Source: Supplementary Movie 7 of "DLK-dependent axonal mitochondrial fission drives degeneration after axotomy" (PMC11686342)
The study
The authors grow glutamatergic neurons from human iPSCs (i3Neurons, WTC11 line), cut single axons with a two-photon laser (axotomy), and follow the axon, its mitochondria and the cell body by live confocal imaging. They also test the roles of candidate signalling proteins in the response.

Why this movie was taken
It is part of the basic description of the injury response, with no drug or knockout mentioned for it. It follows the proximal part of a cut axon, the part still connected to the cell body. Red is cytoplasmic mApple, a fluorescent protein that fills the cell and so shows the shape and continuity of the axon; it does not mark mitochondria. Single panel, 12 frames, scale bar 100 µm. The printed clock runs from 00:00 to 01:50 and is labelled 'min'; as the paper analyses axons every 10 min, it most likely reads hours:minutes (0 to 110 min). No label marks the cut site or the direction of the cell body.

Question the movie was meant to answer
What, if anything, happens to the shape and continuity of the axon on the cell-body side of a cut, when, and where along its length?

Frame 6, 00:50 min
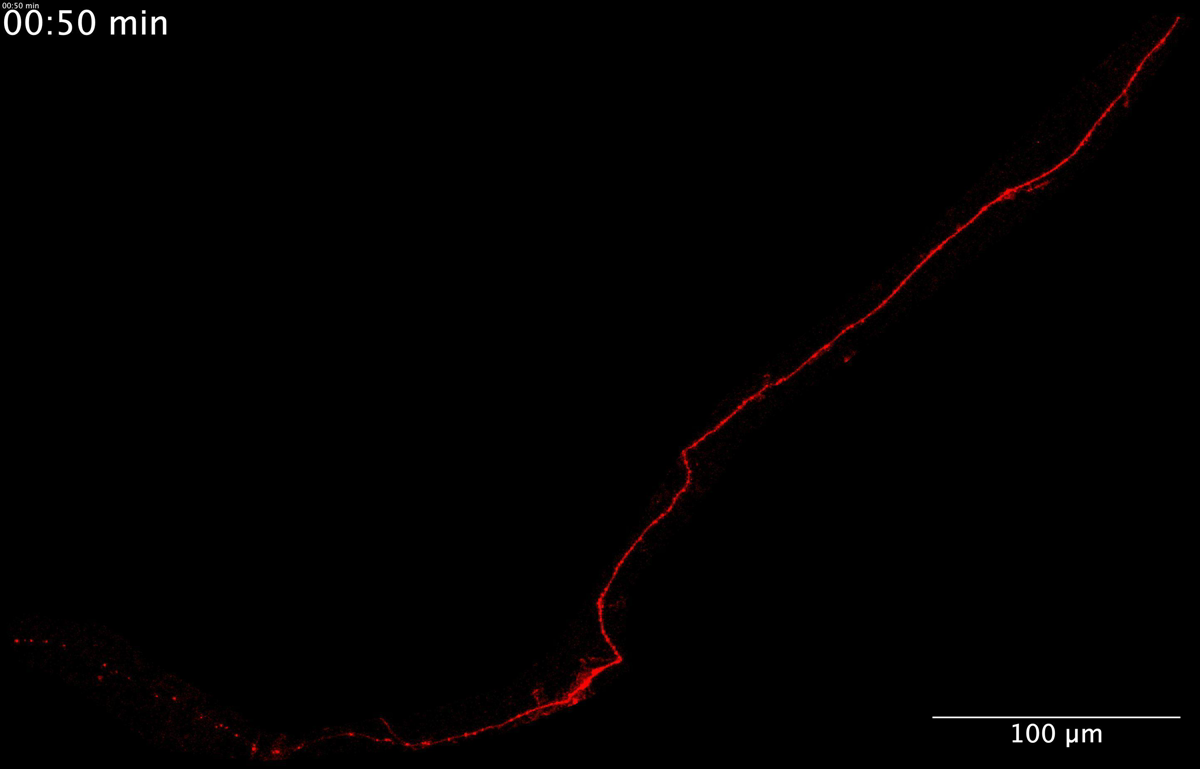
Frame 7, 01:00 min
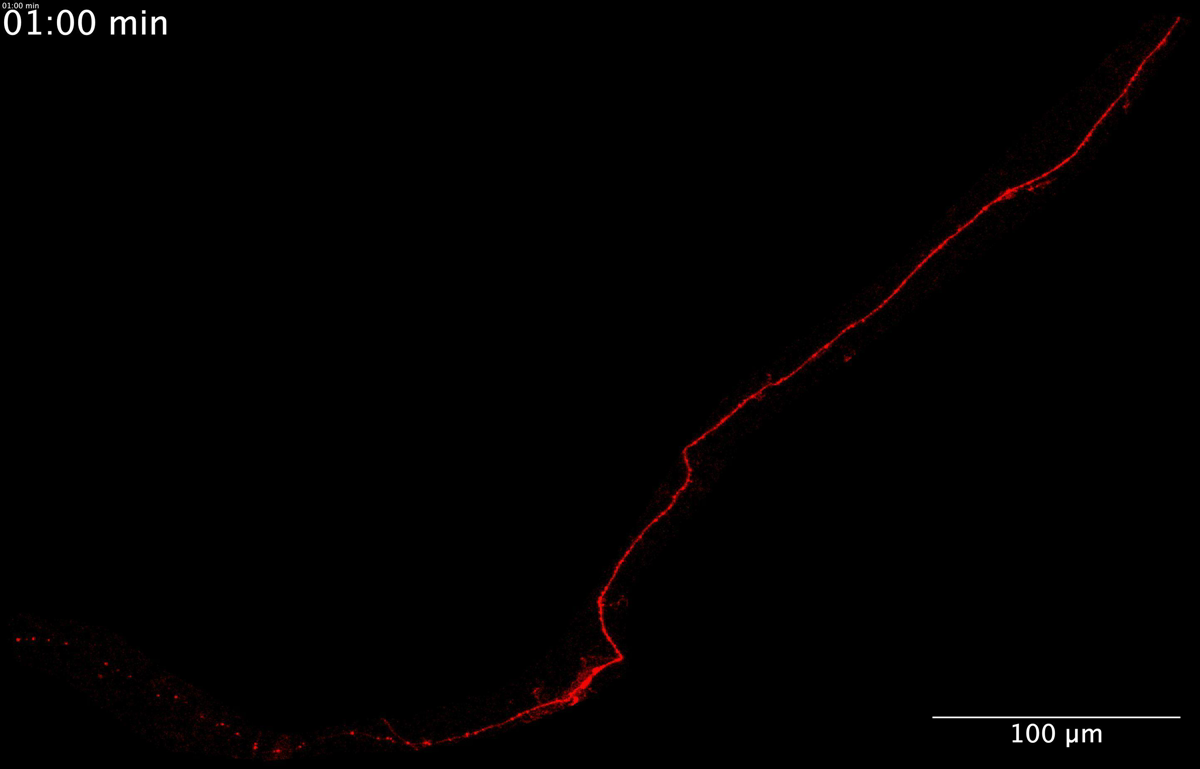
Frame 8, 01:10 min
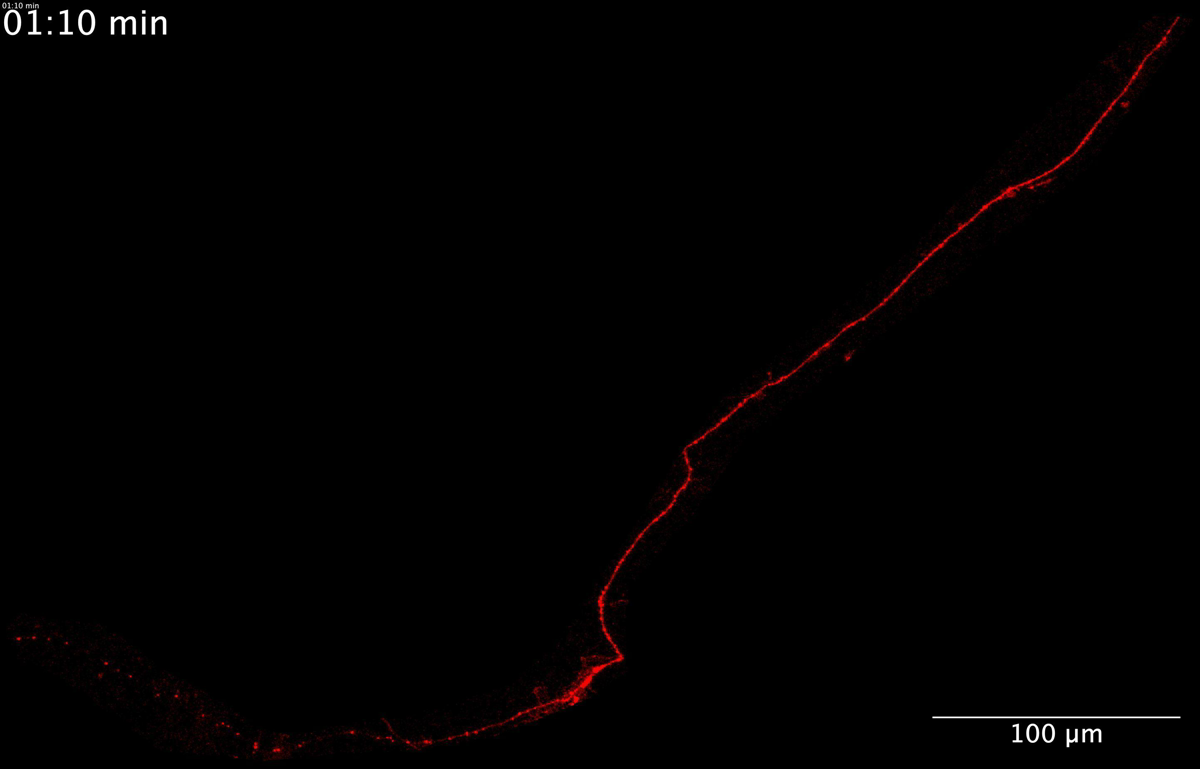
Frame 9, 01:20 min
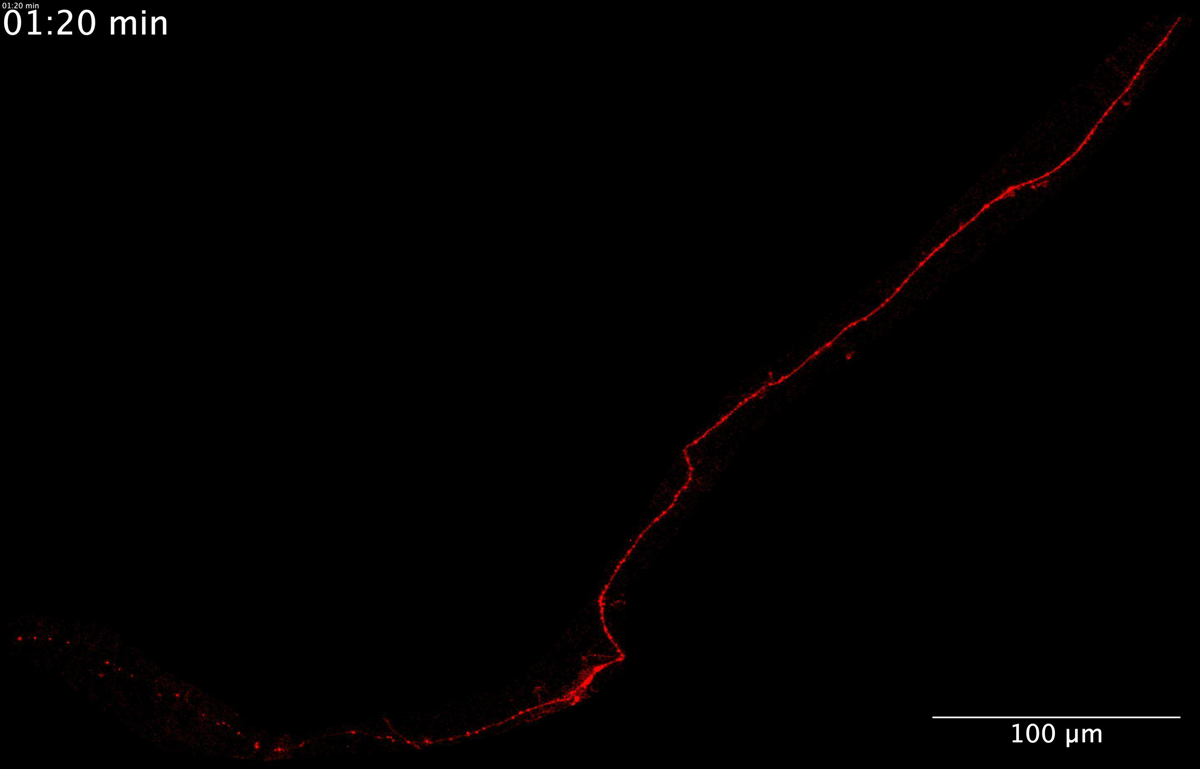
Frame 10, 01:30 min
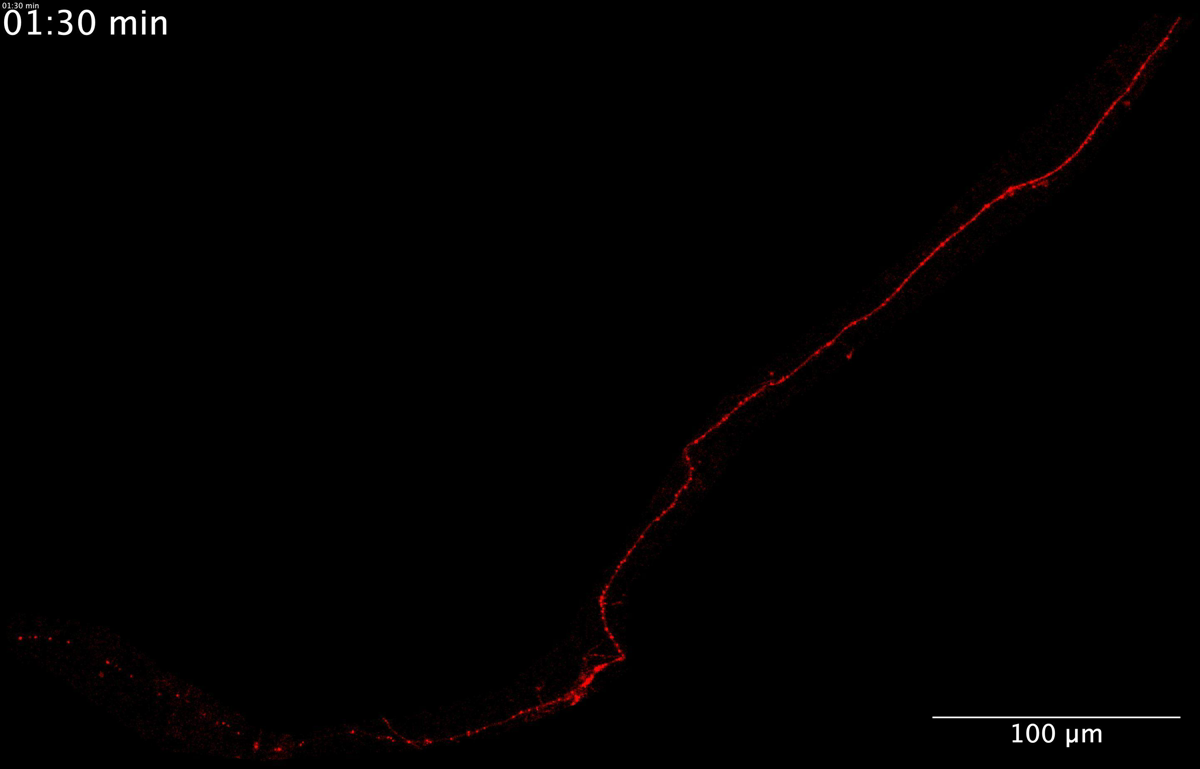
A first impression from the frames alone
Some very thin side processes keep mApple while the parent shaft beside them empties. The side process on the taper keeps about two thirds of its signal throughout, and the strand near the sharp bend is still visible when the shaft link there is gone. If cytoplasm simply drained through a connected lumen, a thin branch with little volume should empty with or before its parent. Inference: these branches may be sealed off at their base, lack the organelles or channels that drive the failure, or belong to another uninjured neurite touching this axon. Local branch sparing would be a notable form of compartmentalised degeneration, and it also argues against bleaching.

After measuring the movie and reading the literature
Strand beside dying axon survives, possibly another cell's
In one movie, two of five fine strands keep a dim, unbroken red signal while the cut axon beside them breaks up, but the clearer one crosses the whole visible strip and is trimmed by the image mask at both sides, so it may well be a neighbouring cell's fibre and not a spared branch.

What cannot be settled comes first. Whether the surviving strands belong to the cut axon needs the unmasked stack, a traced 3D image or photobleaching, and none is available. The evidence is one axon in one movie.

When the cell-body side of this axon breaks up, its cytoplasmic mApple collapses into beads with dark gaps between. Of five fine strands measured, two do not follow. The slanting process on the taper keeps 38-41% of its first signal at 110 min and is unbroken, while shaft gaps 10-20 pixels away hold 0-4%. The horizontal strand at the sharp bend keeps 35% while the shaft link beside it drops to 7%. Neither is noise (z 17-42). 'Two thirds throughout' is too high. Two other side processes fade to 3% and 7%, and the fifth strand is too dim to judge, so sparing is not a rule even on this axon.

The movie is masked to a narrow strip with pure zero outside. The slanting process ends where the strip ends, above and below, and neither end follows the drift of the mitochondria as a free end should (slopes 0.08 and 0.15 against 1). Leaving out the first frame raises them to 0.42 and 0.29, still below 1. It can also be followed past the shaft. So the short 'side branch' is a cropped view of something longer. That it is a labelled neighbour is inference: labelled neighbours occur in the same paper, but a long true branch would be cropped too, a small strand turns back to the axon's next bead, and the process moves and at first fades along with the axon. I put the neighbour at about 60%.

The bend strand ends inside the strip and outlines a veil flap early on. A leftover filopodium or flap edge is my leading guess, a weak one.

Bleaching alone does not explain the shaft's loss, since strands in the same field keep signal. Late red beads largely coincide with mitochondria in the companion movie (99 of 131), so bleed-through should be considered before reading them as fragments.

The source figures do not report this. Fig. 1m shows small side remnants left after the shaft fades, unmarked and unmeasured; Fig. S4a shows a stub gone with its axon by 6 h. The nearest opened paper, PMC6588497, describes retrograde degeneration halted at a bifurcation, a different geometry. 'Artefact' here refers to the branch-like look of the taper process; the persistence of signal is real.

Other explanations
1. True branch of the cut axon, sealed at its base and spared: about 25-30% for the taper process. For: meets the shaft at a bead, hairpin rejoins the next bead, moves with the axon. Against: two other side processes of the same axon empty. Sealing itself is untested.
2. Residual filopodium, retraction fibre or veil edge with bound mApple: about 50% for the bend strand, about 10% for the taper process. For: the bend strand frames a thin veil flap in frames 1-4, falls early, then levels. Against: no membrane or actin marker.
3. Mito-GFP bleed-through: 99 of 131 red spots in frame 12 lie within 2.5 px of a mitochondrion, so it matters for beads. Green on the lower process and bend strand is 13, like the shaft gaps (13-18), so it does not explain those; the piece past the shaft carries green (41), and the upper process is outside the green mask and untested.
4. Noise, drift, scaling: excluded for the 2 continuous strands.
5. Bleaching as the cause of shaft loss: disfavoured; nearby strands keep 35-56% while shaft gaps keep 0-4%, and an isolated spot (850,357) keeps 118 to 109, though that spot may be bound or autofluorescent material.

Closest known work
Nearest opened: PMC6588497 (review). In mouse spinal cord, retrograde degeneration after one branch is cut is typically halted at a main bifurcation and the spared branch is kept. Same: branch geometry shapes retrograde degeneration. Differs: there the wave stops and the parent survives; here the shaft fails on both sides of the contact. What would be left as new is only a thin process keeping cytoplasm beside an emptied shaft, and parentage is unproven.
PMC9915495 (preprint of the source paper, opened by keyword): no returned passage on it.
Not opened, openings only: PMC12571483 (spared synaptic branch restrains DLK/Wnd signalling in fly motoneurons); PMC11977209 (axon pruning); PMC5015069 (mitochondrial dynamics and retrograde axonal insult).
Six searches returned no report of this pattern; that is a limited search.

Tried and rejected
Noise or compression: rejected by random placement. Drift: corrected locally, result stands. Saturation: affects early shaft only and hides loss. Duplicate frames: total signal differs in every frame. Free upper or lower end: rejected on all-frame slopes; drift is only about 2.4 px and excluding frame 1 raises the slopes, so the match to the noise edge carries more weight. An earlier axon-ridge estimate (slope -0.26) was less reliable because the fading ridge shifts. Independent motion as a sign of a second cell: not found. Mito-GFP as a continuity test: inconclusive, because the two channels are masked differently.

